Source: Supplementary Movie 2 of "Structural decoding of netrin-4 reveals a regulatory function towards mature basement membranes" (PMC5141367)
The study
The authors examine the structure of the secreted protein netrin-4, what it binds, and whether it affects laminin networks, basement membranes and the behaviour of blood vessel cells. One of their tests follows cultured endothelial cells on Matrigel, a gel of basement membrane material made mainly of laminin 111, with or without added netrin-4.

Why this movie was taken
It is the untreated control, with no netrin-4 added, for comparison with a treated culture. Human dermal microvascular endothelial cells (HDMECs) were seeded on a layer of set Matrigel; the methods state that VEGF and PDGF (10 ng/ml each) were added for endothelial cells. It is a single grey-scale, transmitted-light view from time-lapse microscopy, with no fluorescent marker, so brightness does not report any molecule. The movie covers 14 h in 144 frames, about 6 min apart if evenly spaced; no clock is printed. The scale bar at bottom right appears to read 200 µm, but the label is small.

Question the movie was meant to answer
How do untreated endothelial cells behave and arrange themselves on Matrigel over 14 h, and does the arrangement change with time?

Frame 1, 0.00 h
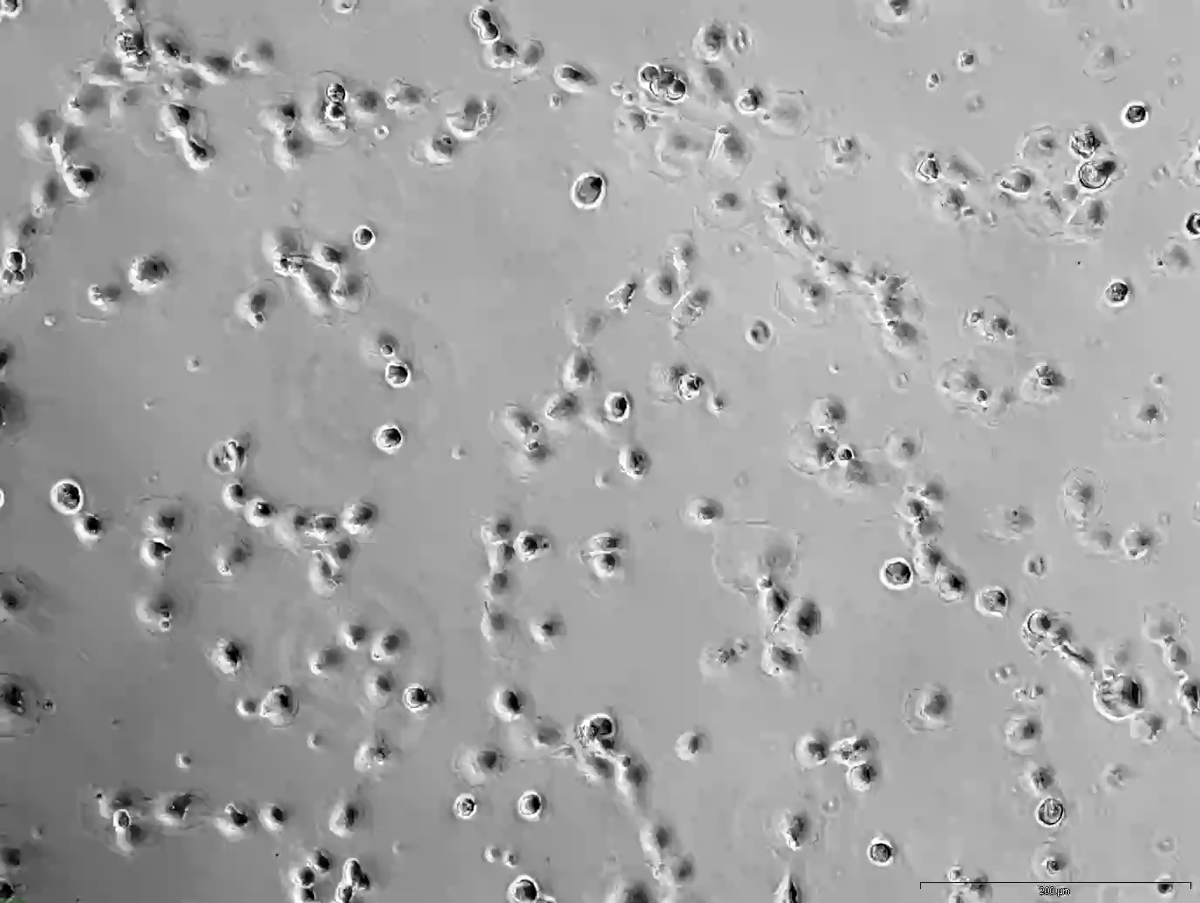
Dermal microvascular endothelial cells are settling on a laminin-rich gel and have begun to gather, but they have not yet built a continuous network. In life these cells line small vessels and rest on basement membrane. Matrigel offers a similar surface, on which, in other work, endothelial cells grip laminin through integrins, pull on the gel with actomyosin, migrate along the strained matrix and join through VE-cadherin, forming cords around cell-free meshes within hours. VEGF mainly supports endothelial motility and survival; PDGF's direct effect here is less certain. With no netrin-4 added, this culture shows what the cells do on an unaltered laminin gel, the baseline for judging whether netrin-4 changes that behaviour.

Most cells are still compact and rounded, so adhesion and spreading are at an early stage. Some have a thin, flat skirt around a thicker body, which suggests lamellae spreading on the gel, while sharply refractile spheres are probably loosely attached or dying. Many cells already sit in short chains and clumps separated by bare gel, including a curved row in the close-up. Those rows could reflect early attraction and contact since seeding, or simply how the cells landed; only their later movement can tell.

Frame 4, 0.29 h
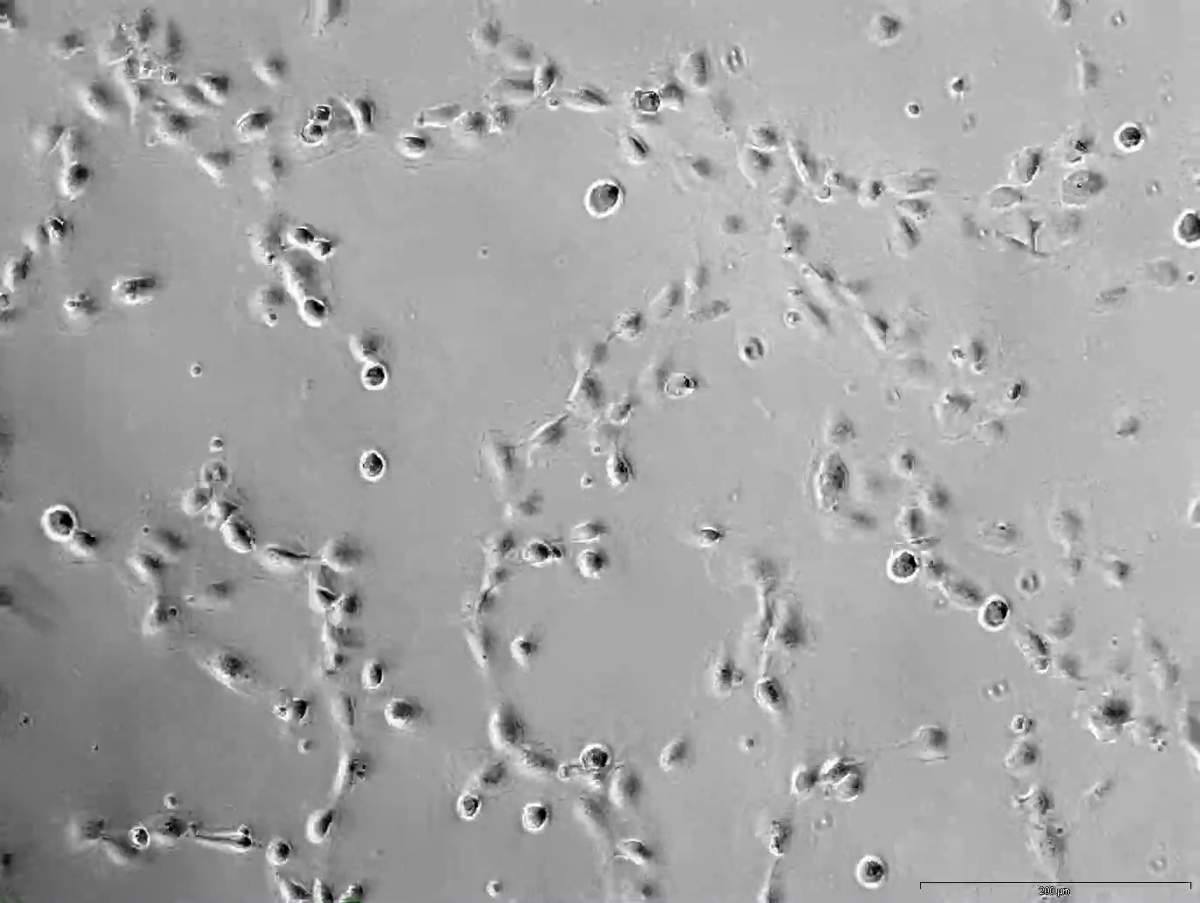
The endothelial cells are now pulling themselves into cords, so the rows seen at the start are being actively built rather than just reflecting where cells landed. In the close-up, a loose group below the curved row gathers into a line with it, and within about 18 minutes a nearly continuous strand runs down to the cells below. Many cells have stretched into spindles along the strand axis, with thin processes reaching neighbours, and similar chains now outline large areas of bare gel.

Some cells moved roughly 30–40 µm, fast for endothelial crawling if the frame spacing is right. Actomyosin traction probably strains the laminin gel between cells, so they both crawl along the tensed matrix and are drawn together with it; chemical attraction could also contribute. VE-cadherin junctions would then hold the contacts, though unlabelled images cannot show them. Several refractile spheres remain round, consistent with weak attachment, and many links are still broken.

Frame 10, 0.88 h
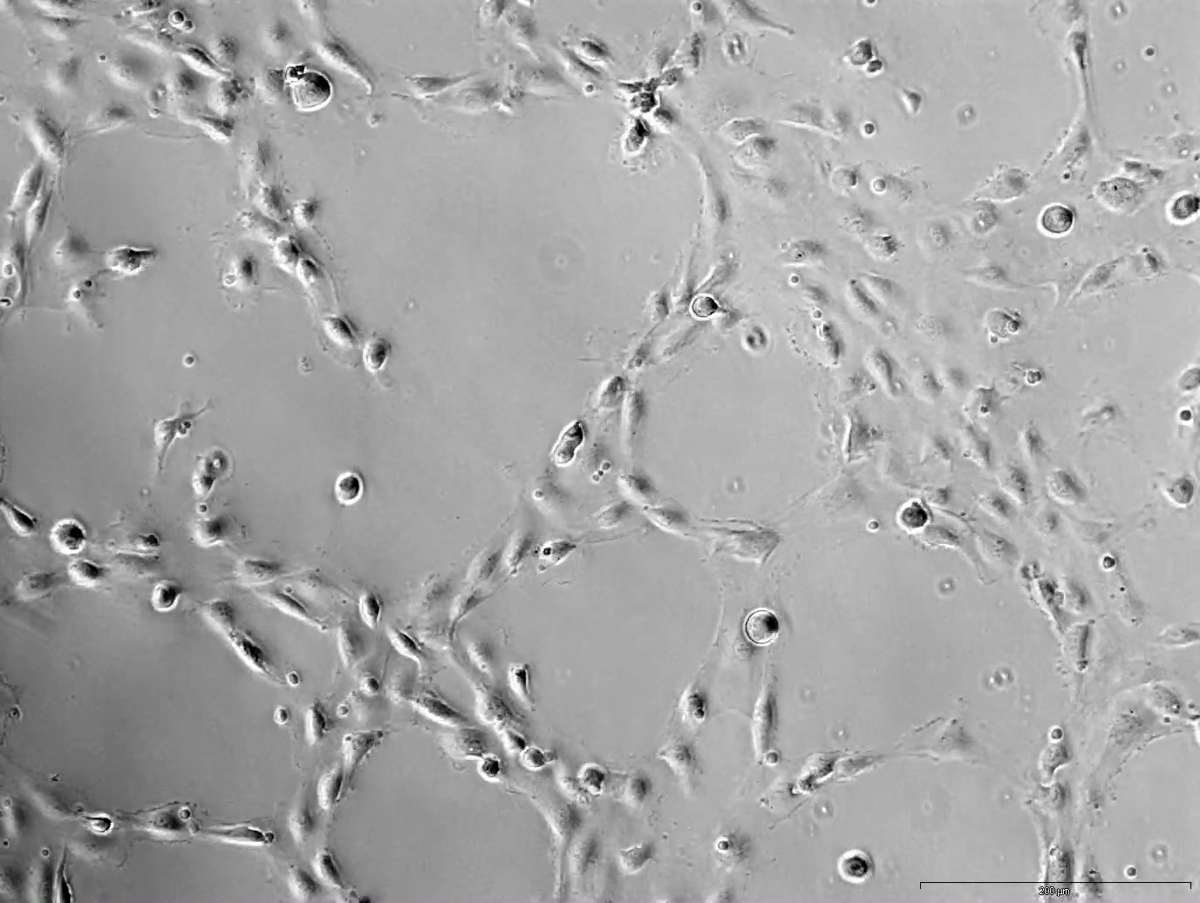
The endothelial cells are now joining separate cords into a branched network, by cord bending and by recruiting cells from between them. In the close-up, two facing cords start about 90–100 µm apart. The right-hand one kinks toward the other as loose cells in the gap stretch into spindles, and by 0.78–0.88 h they meet at a multicellular branch point.

Remodelling breaks links as well as making them: the upper part of the right-hand cord comes apart around 0.49–0.59 h, then reconnects along a straighter, diagonal path. Straightening and smooth, concave mesh edges suggest tension, probably from actomyosin pulling on neighbours and the laminin gel, though directed crawling could contribute. A tight knot of cells at the top now anchors a long curved cord. It also gathers in a round, refractile cell from roughly 50 µm away, so not all such cells are inert. To the right, flattened cells still form a broad sheet, so cord formation is uneven.

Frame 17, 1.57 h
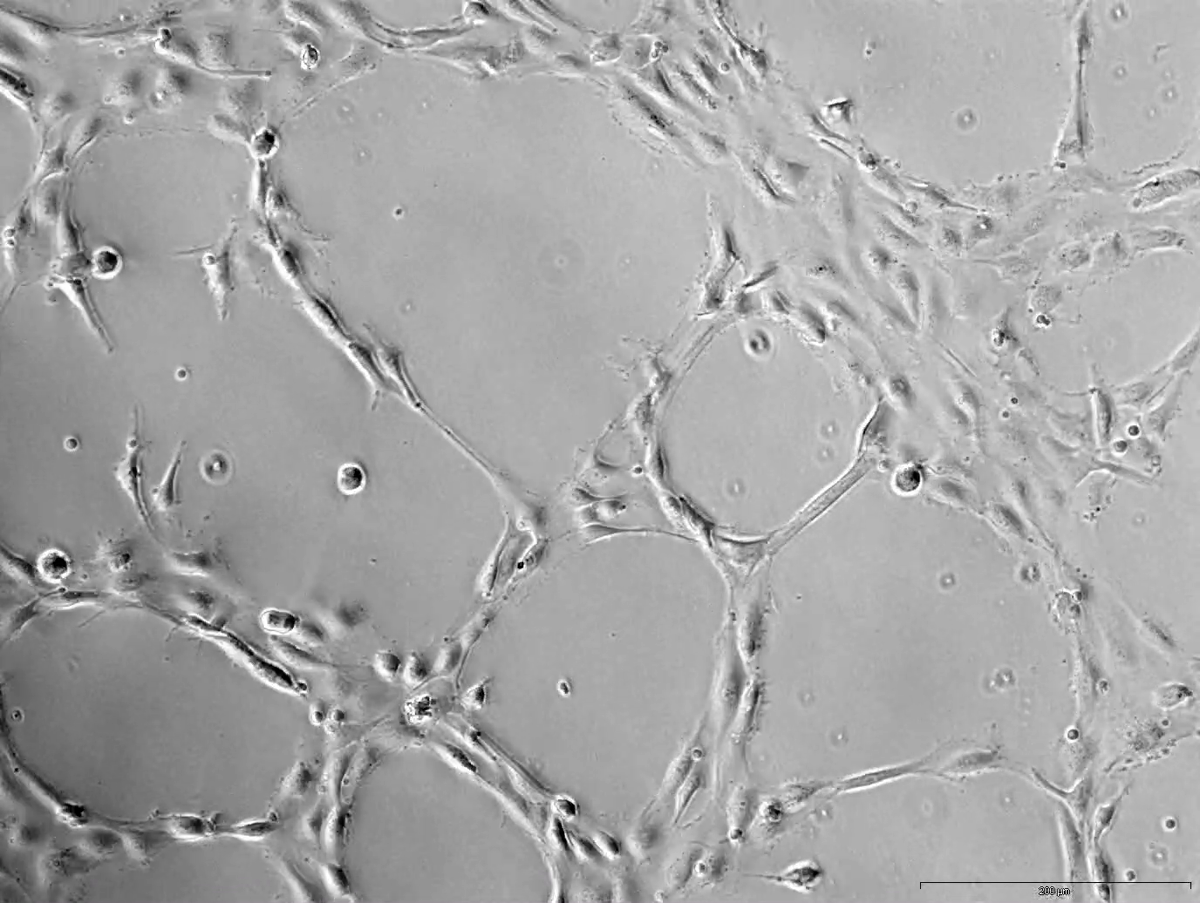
The endothelial cells are closing gaps and tightening loose rows toward cords, while still discarding some links. The free-ended chain on the left faced a neighbouring cord across about 160 µm of bare gel. That cord puts out a thin process toward the chain while the chain's leading cells stretch toward it; the two sides meet at about 1.5 h, and a narrow strand joins them by 1.57 h. Such aim suggests each side senses the other, perhaps through strained laminin gel, though a diffusible attractant could do the same.

To the right, two loosely paired rows draw closer, side by side but not yet merged, below a taut Y-shaped junction, whose third arm now closes a rounded mesh. Both are consistent with contractile tension.

The anchorage at the top knot proved temporary: the knot loosens and the curved cord is lost between about 1.1 and 1.4 h, leaving a short stub, so the spread cells of the right-hand sheet now border the large mesh there. Cells in that sheet are lengthening side by side, but remain a sheet. One isolated sphere shifts only about 10 µm, so it is neither crawling far nor being dragged far by the gel.

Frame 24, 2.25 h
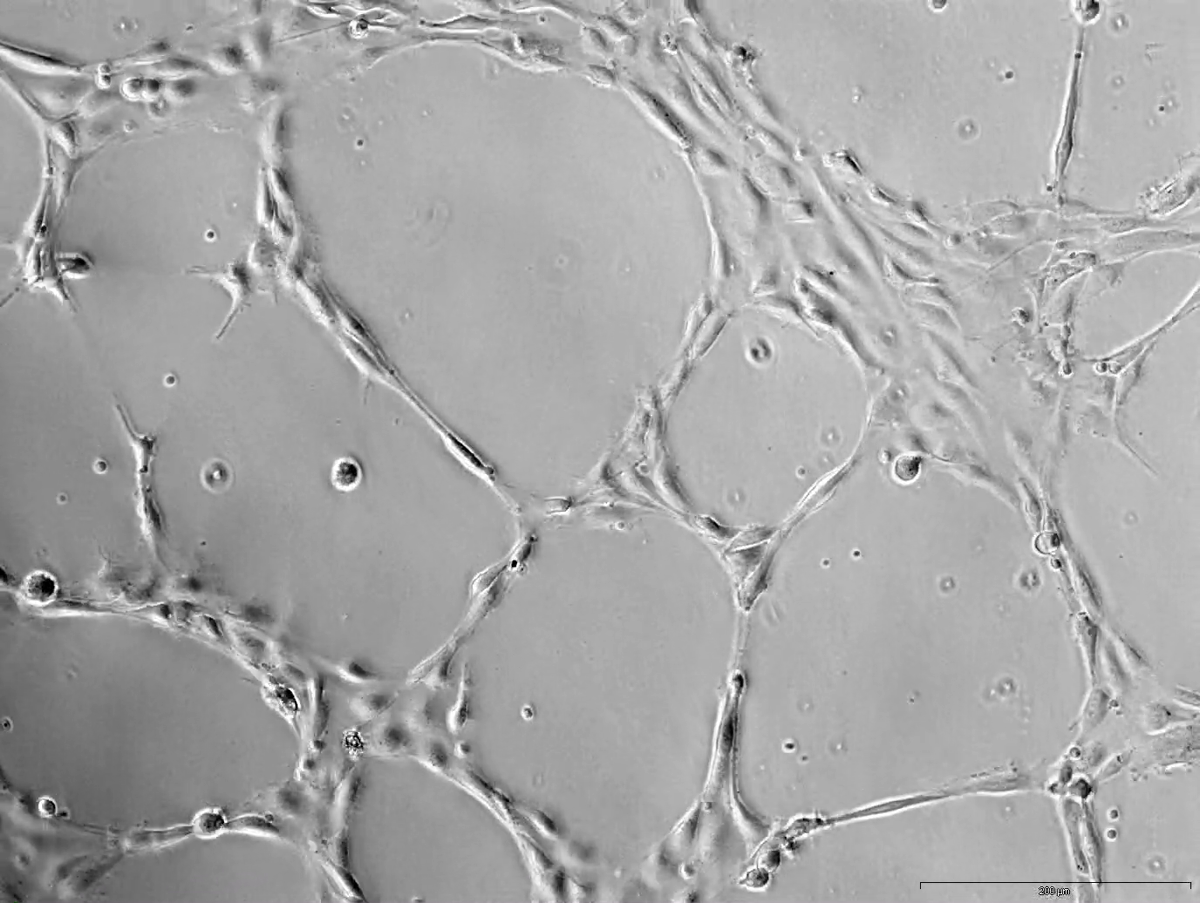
The endothelial cells are now consolidating: they add few links, pull loose rows into thinner, straighter cords and gather at junctions. Below the Y-shaped junction, two parallel rows merge into a single strand. One cell draws up into the junction while the others shift down the strand, leaving a thread-thin stretch just below the junction that still spans the gap, as expected of a cord under tension.

In the close-up, two isolated spindle cells approach side by side, then from about 1.96 h slide into an end-to-end chain that reaches the cord below and sends a process toward the cluster above. A dark, granular, probably dying cell shifts roughly 55 µm with the junction around it, so it is probably carried passively by its neighbours or the gel.

The sheet on the right is no longer holding its form: its cells align into a bundle, and its margins condense into cords. One stretched cell group joins its edge, giving the large mesh a smooth, rounded border.

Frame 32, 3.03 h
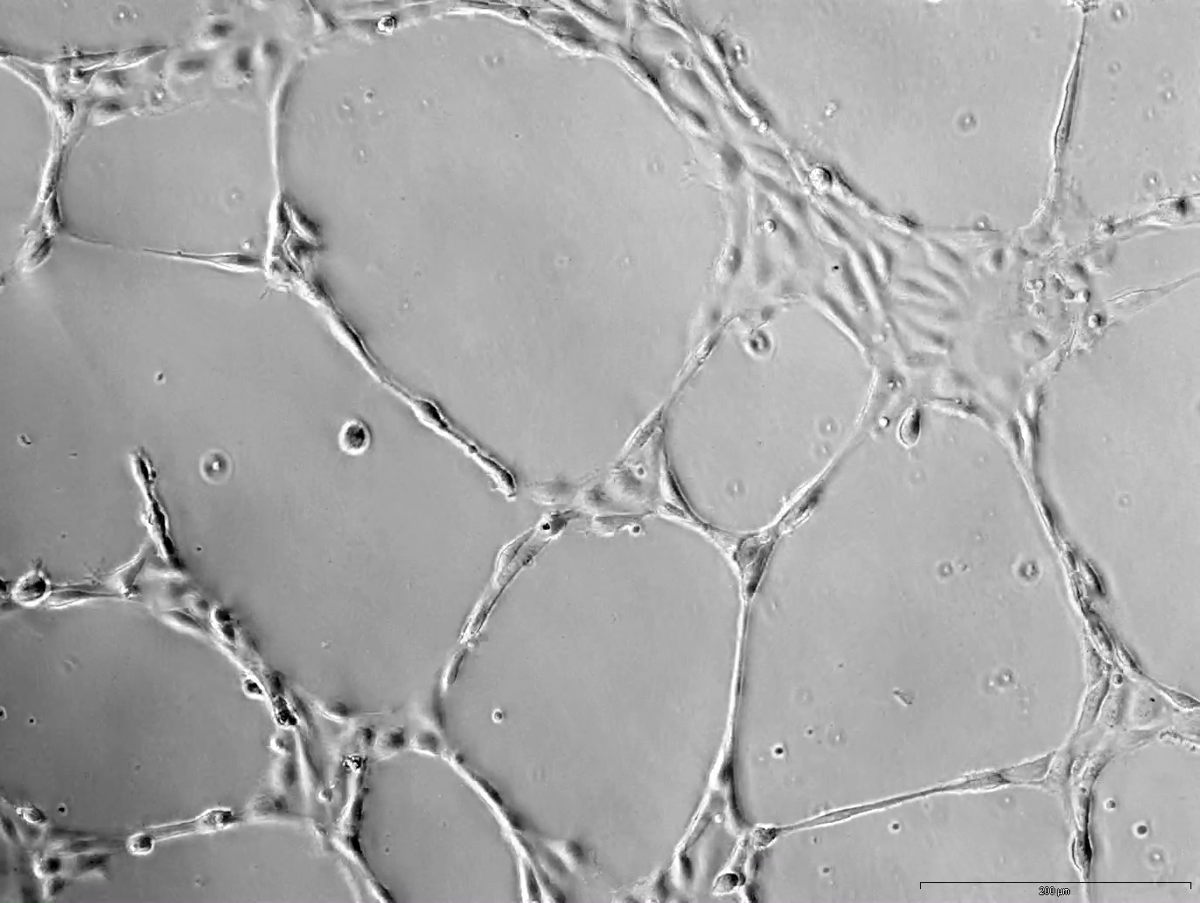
The endothelial cells are now replacing scattered probing with a few load-bearing links, and links that lose support are dropped. In the upper left, a star-shaped cell group gives up its side processes for one that extends toward the facing cord, and between about 2.7 and 2.9 h they form a thin bridge, closing a mesh. In contrast, the process from the chain below withdraws early on. Its end cell rounds up and nearly separates at 2.74 h, then rejoins a shorter chain, so this attempt to reach the cluster above has failed for now.

In the close-up, a side spindle zips together with a neighbouring cord, which moves its foothold on the cluster below. The long diagonal cord now ends bluntly, its contact with the central junction faint, so that link is probably weakening.

Cells leave the vertical strand above the new bridge and gather at its junction, again consistent with tension. The sheet contracts at its margins but keeps a core of parallel cells.

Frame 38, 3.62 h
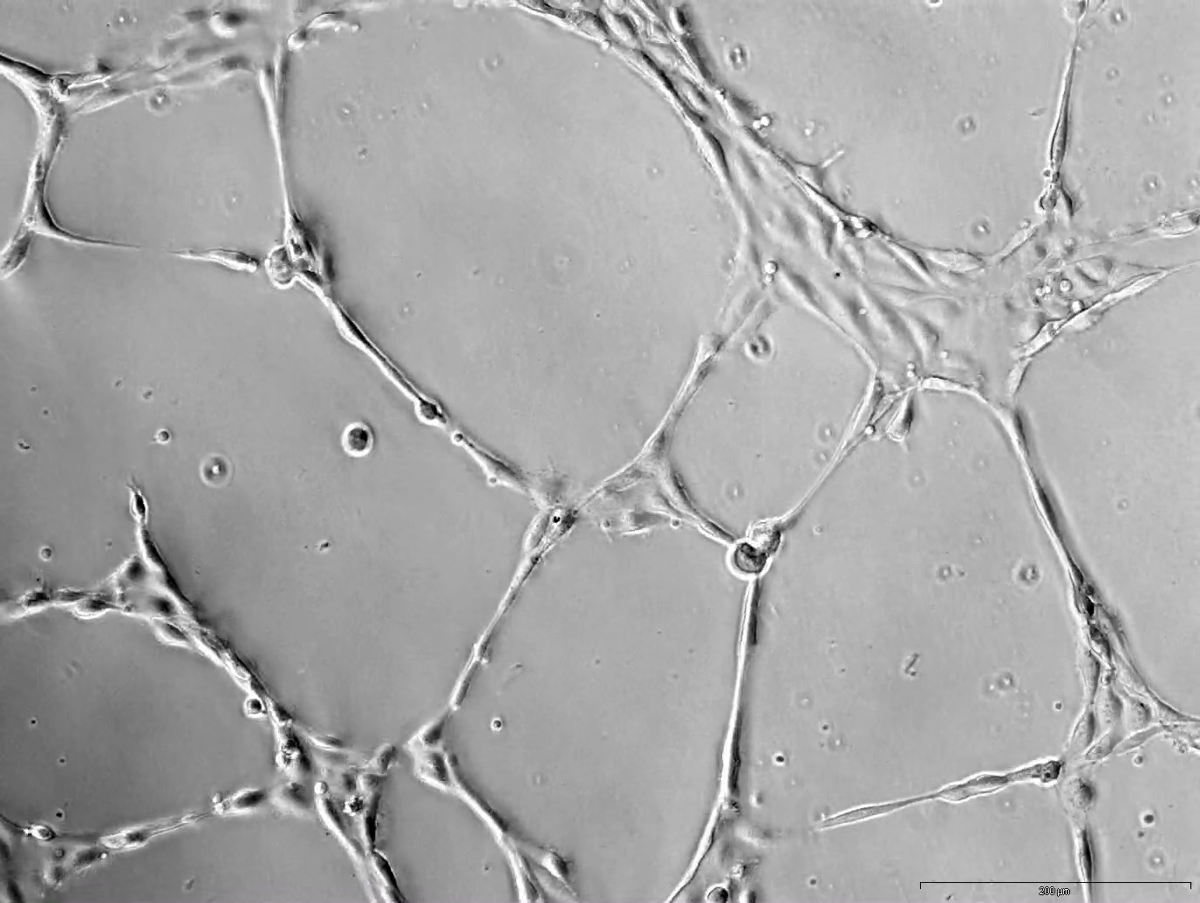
The endothelial cells are still trading links, and the network is settling onto straighter through-lines. The diagonal cord I thought was losing its central contact has instead rejoined: its end reaches the junction by about 3.3 h and now lines up with the cord below. That lower cord also firms its foot, as its cells draw together into a triangular junction with the right-hand branch. By 3.62 h the neighbouring cluster is almost separated from it.

At lower right, a long strand loses its left anchor between about 3.3 and 3.4 h. Its free end pulls back only some tens of micrometres and stays straight, so it is probably still gripping the gel. The new upper-left bridge has thinned almost to nothing.

Cells round up at two junctions, most clearly at the Y-shaped one from about 3.2 h. Contraction, early mitosis or death could explain this; what follows should tell. The sheet narrows further into aligned bundles.

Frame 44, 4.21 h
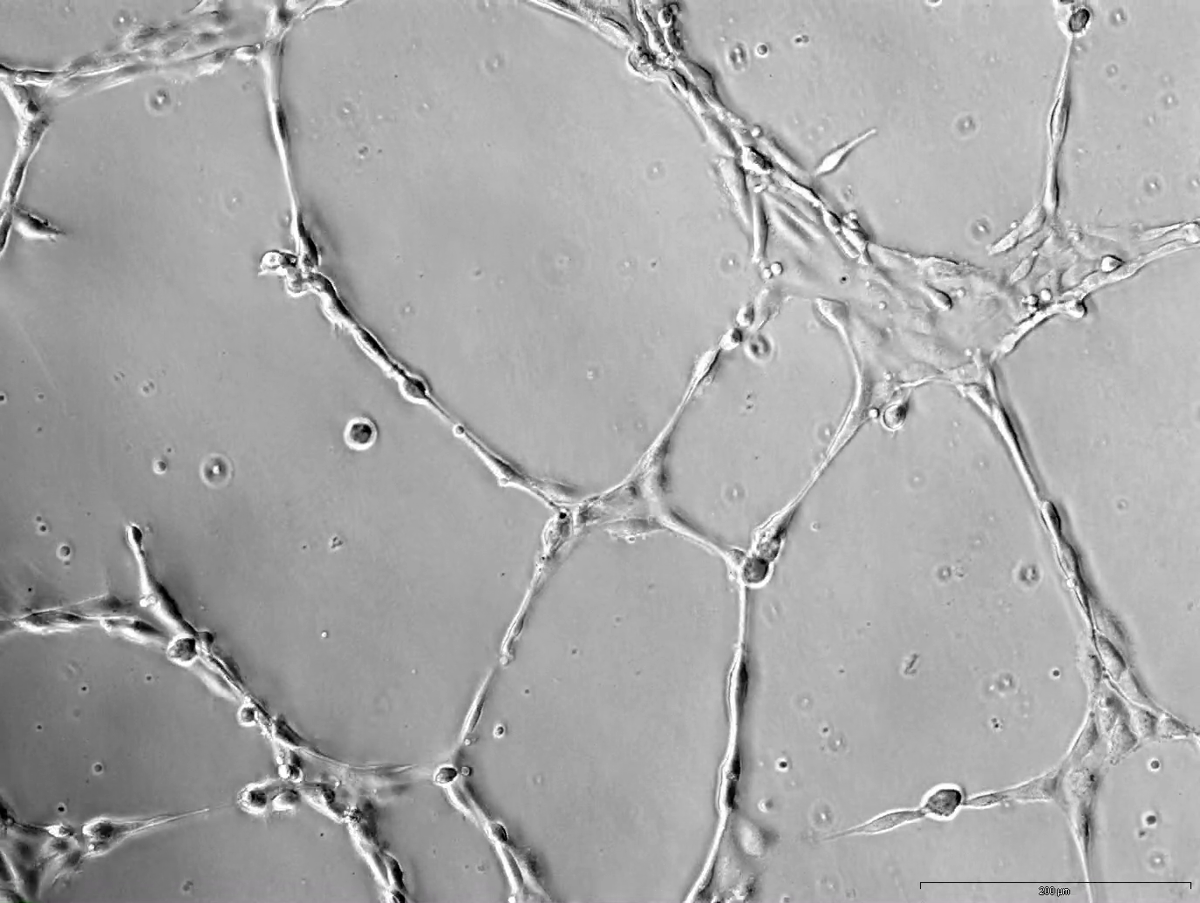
The endothelial cells are now shedding weak links and condensing what remains. The upper-left bridge fails at both ends before it parts: its spindle loses contact with the right-hand junction by about 3.7 h, the cell at its left end rounds up at 3.8 h, and the thread is gone by 3.9 h, reopening the mesh it closed. The spindle collapses within one frame into a ragged, blebbed ball that reaches the junction's cells by about 4.1 h, while the left cell stretches again into a short stub. This quick, two-sided retreat suggests that the bridge was under tension with little grip along its length, unlike the lower-right strand, which still stays straight; the blebbed cell may also have been damaged. A second thread, at lower left, parts after about 4.1 h.

Neighbouring cells can also rescue links: the cluster that seemed about to separate from the triangular junction was bridged again by 3.7 h, and a thin, smooth strand now joins them. The failed upward chain has retreated roughly 20–30 µm further, while its broad base narrows into the cord.

More cells bulge as beads along the cords, including one in the lower-right strand. The Y-junction cells remain rounded, with division, contraction and death still unresolved. The sheet is splitting along its upper-left margin into strands, with a thin core left.

